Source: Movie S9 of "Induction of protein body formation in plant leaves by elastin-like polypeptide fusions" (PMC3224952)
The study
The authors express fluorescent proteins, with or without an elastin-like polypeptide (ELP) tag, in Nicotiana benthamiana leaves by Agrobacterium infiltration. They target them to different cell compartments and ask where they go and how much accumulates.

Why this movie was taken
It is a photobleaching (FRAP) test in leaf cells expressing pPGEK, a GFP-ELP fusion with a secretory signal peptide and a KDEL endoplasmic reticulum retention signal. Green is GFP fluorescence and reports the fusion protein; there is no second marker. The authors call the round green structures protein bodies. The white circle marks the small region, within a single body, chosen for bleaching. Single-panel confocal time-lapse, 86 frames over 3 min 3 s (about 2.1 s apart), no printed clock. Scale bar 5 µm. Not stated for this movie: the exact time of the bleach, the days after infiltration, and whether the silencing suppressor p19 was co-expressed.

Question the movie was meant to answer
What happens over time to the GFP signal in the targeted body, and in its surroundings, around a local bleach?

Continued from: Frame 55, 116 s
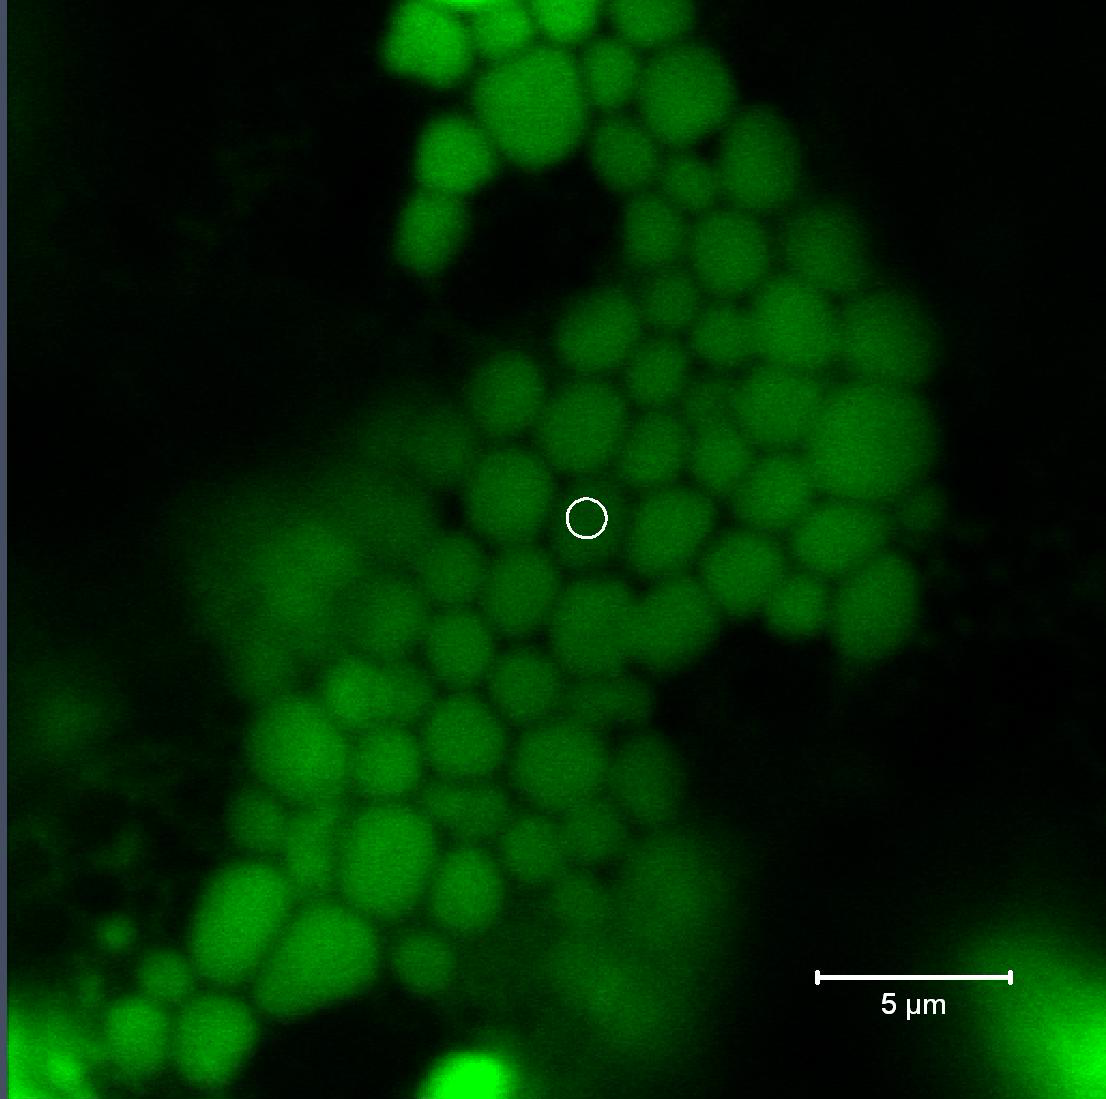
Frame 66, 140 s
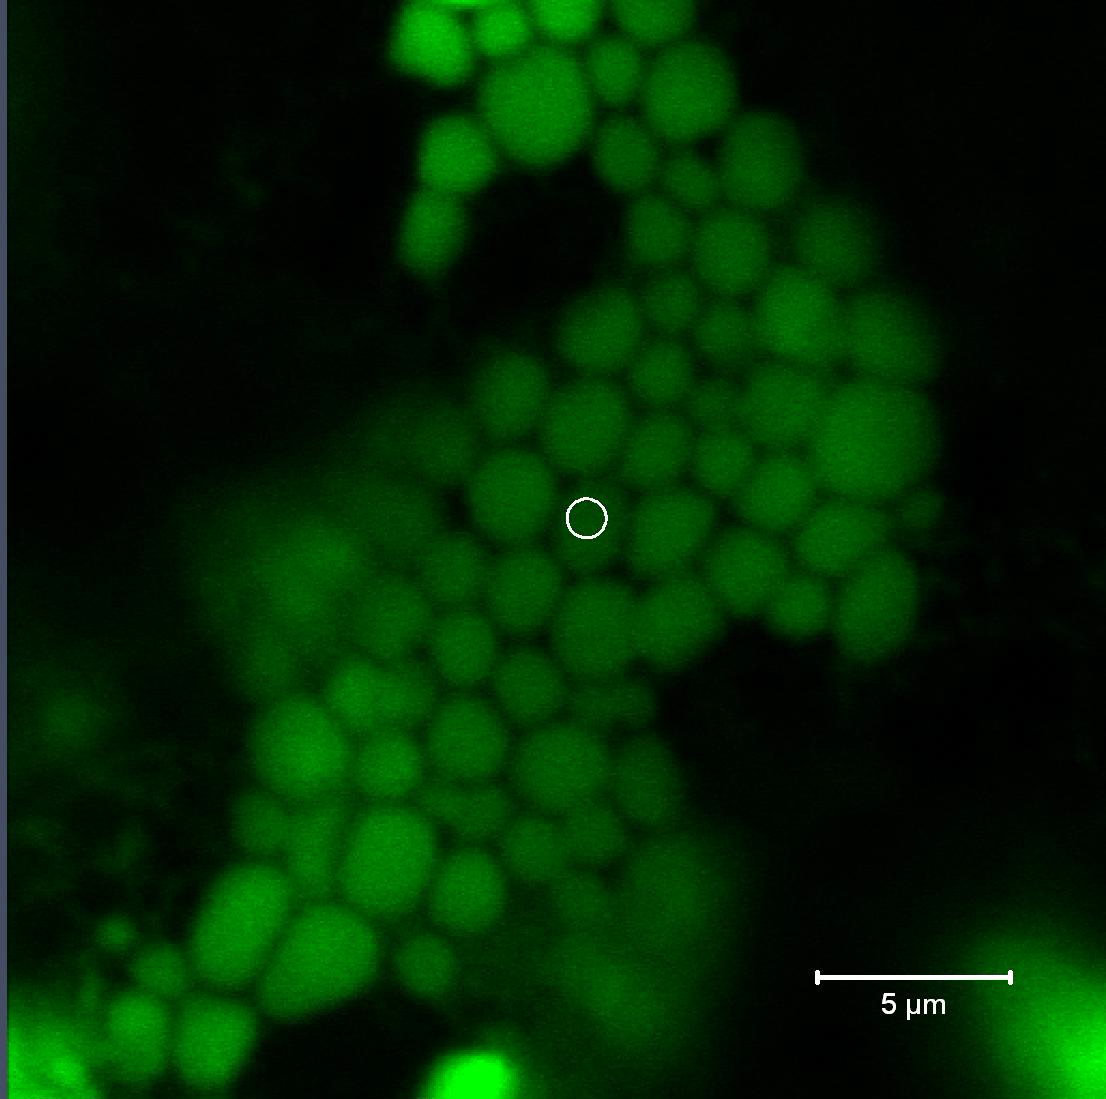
The bleached protein body is approaching balance with its surroundings. At 140 s, about 118 s after the bleach, its GFP sits at a plateau near half of its starting level, while the bordering bodies have fallen to about two-thirds of theirs. The target is now about 80% as bright as they are. Allowing for the general dimming, the refilling follows a time constant of roughly a minute, far slower than mixing inside a body but fast enough to link these stores over the life of a cell. They are therefore probably connected compartments rather than sealed ones.

The frames do not show the connection itself. Continuity through ER fits other work on such bodies (PMC4876836); direct necks between touching bodies are an alternative.

The pack moves by less than 0.1 µm and the target keeps its place among the same neighbours, so exchange does not depend on bodies rearranging. Below the touching pair next to the target, an elongated patch shows two lobes, probably two bodies seen through a focal shift rather than one dividing. I see no clear fusion.

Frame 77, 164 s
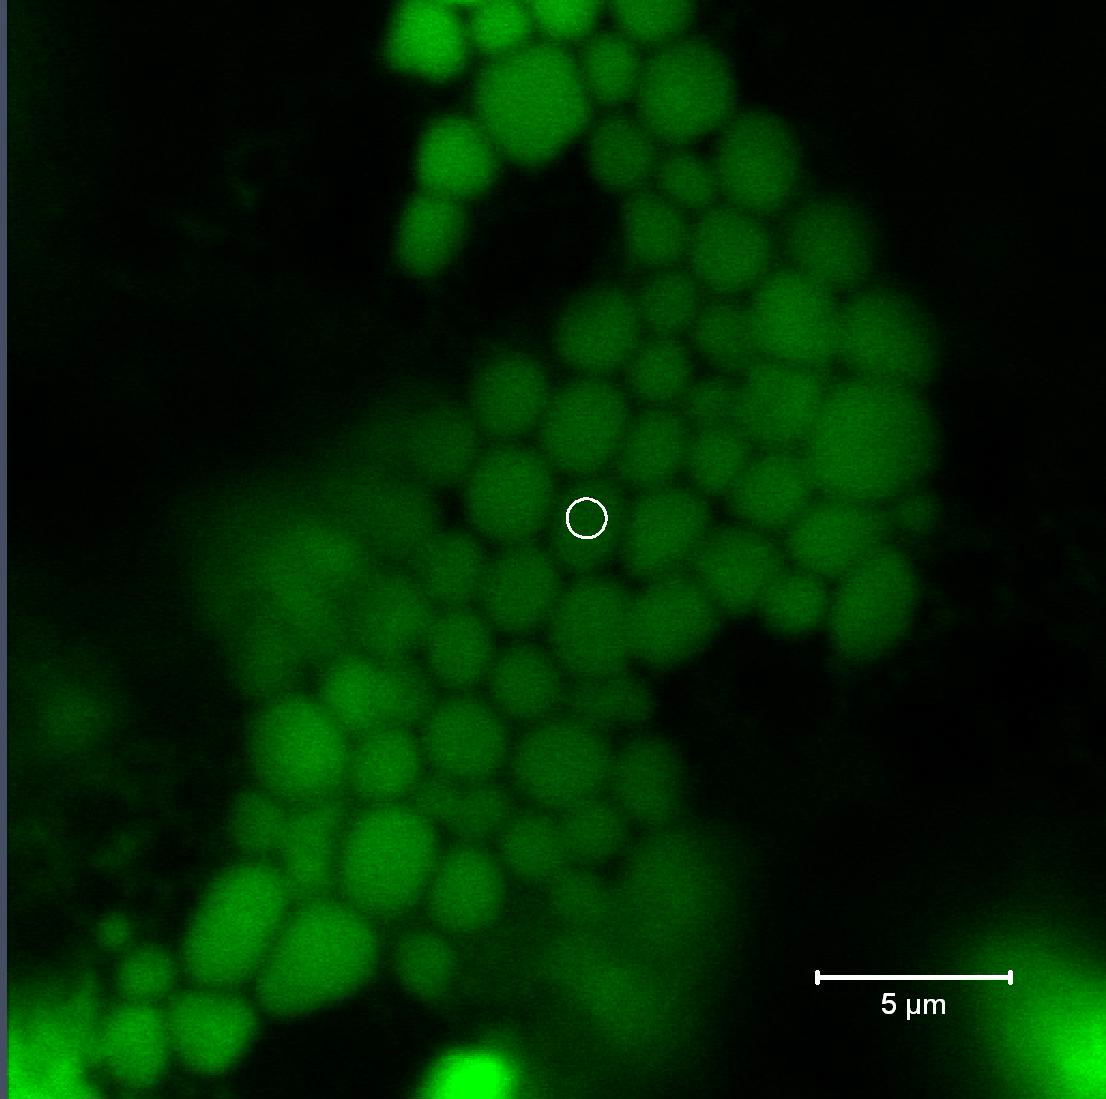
The refilled protein body now holds steady. At 164 s, about 142 s after the bleach, its GFP is unchanged at about half its starting level, while the bodies around it dim a little more, so it reaches about 85% of their brightness. A steady level while its neighbours fall suggests that inflow of intact fusion is still roughly offsetting what scanning destroys.

In the authors' companion movie, six bodies bleached together regain their GFP more slowly than this single body, and the central ones lag behind the outer ones. A return of GFP from a dark state should not depend on how many bodies were bleached, whereas supply from outside has farther to travel. That favours transport here too.

The pack moves by less than 0.1 µm, and the target stays among the same neighbours. Borders elsewhere sharpen and blur with focus, with no clear division or fusion. The probable ER strands at the pack's lower end remain faint and keep rearranging.

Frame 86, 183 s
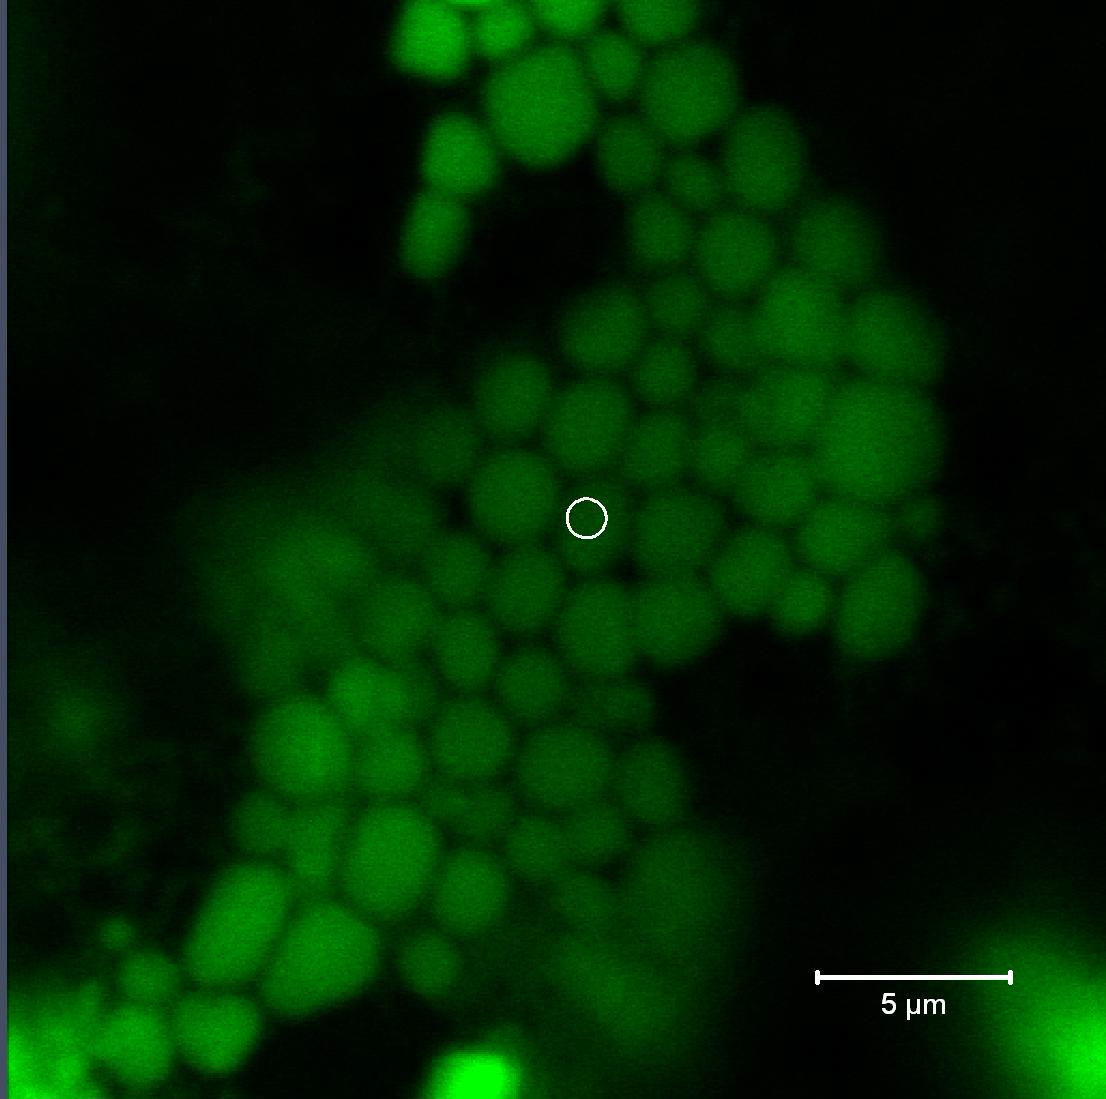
The protein body ends the movie largely resupplied relative to its surroundings. About 161 s after the bleach its GFP is near half its original level and about 85% of its bordering bodies' brightness; before the bleach it was slightly brighter than they were. Over the last 20 s it dims slightly together with them, as a body that has nearly balanced with its neighbours would under continued scanning. The seams around it are clearly darker than its filled disc, so the returned GFP lies inside the body.

The pack drifts by about 0.1 µm with neighbours in order, and the body beside the target looks broader and dimmer, probably from a focal shift. I see no clear fusion.

Overall, the fusion probably mixes within a body in about two seconds and enters a bleached one over roughly a minute. The cell thus stores its fusion in fluid bodies that keep their outlines yet exchange contents with the rest of the system. ER continuity is the likeliest route, supported by other work (PMC4876836) but not visible here.

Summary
This leaf cell makes a secretory GFP-ELP fusion, keeps it in the ER with KDEL, and stores it in crowded protein bodies mostly about 1 to 2.5 µm across. ELP self-association probably concentrates the fusion there; in other work ER membrane surrounds such bodies (PMC4876836). From 0 to 19 s the bodies held their GFP steadily. By 22 s one body had gone dark evenly across its full width, although the laser targeted only its middle. The fusion therefore probably mixes within a body in about two seconds, though light spreading beyond the circle may have contributed. Touching bodies stayed bright, so nothing is shared that fast between bodies. The target then refilled: from about a sixth of its starting GFP at 24 s to a third at 45 s, 43% at 69 s and a plateau near half from about 116 s. Unbleached bodies dimmed meanwhile, so the target rose from about 20% to about 85% of its neighbours' brightness. The pack drifted without clear fusion.

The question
The GFP signal falls throughout the targeted body by 22 s, while bordering bodies keep theirs. It then returns steadily and evenly across the body, with a time constant of about 30 s as seen, or about a minute after allowing for the general dimming. The surroundings dim gradually, the nearest bodies most, with no bright front leading into the target. The movie answers clearly that the loss is confined to one body and that its signal substantially recovers. This favours exchange with ER or other bodies over sealed storage. It does not show the route. New synthesis is unlikely, because unbleached bodies do not brighten; out-of-focus light is unlikely, because the seams do not brighten; reversible GFP darkening may add to the early rise. Internal mixing is inferred, not seen.

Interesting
1. The fusion seems to mix inside a body in seconds but to enter it over about a minute (22, 45, 69, 93 and 140 s). Narrow ER connections may limit entry, or the fusion may rarely leave its condensed phase. The extra dimming of the nearest bodies could be their contribution, though scanning and focus also matter. I am fairly confident of the contrast and less so of its cause. Photoconverting one body, bleaching the ER nearby or electron tomography of necks would test it.

2. Bodies touch for three minutes without clear fusion, though their contents seem fluid and exchange. A membrane probably prevents merging; a surface layer on the condensate is an alternative. I am fairly sure fusion is rare here, but unsure why. An ER-membrane marker, electron microscopy and half-body bleaching would help.

3. Several bodies toward the lower end of the pack are oval or flattened where they meet others, suggesting soft stores pressed by neighbours. My confidence is moderate for the shapes, since focus alters outlines, and low for the cause. Three-dimensional imaging, and watching whether bodies round up when separated, would test this.

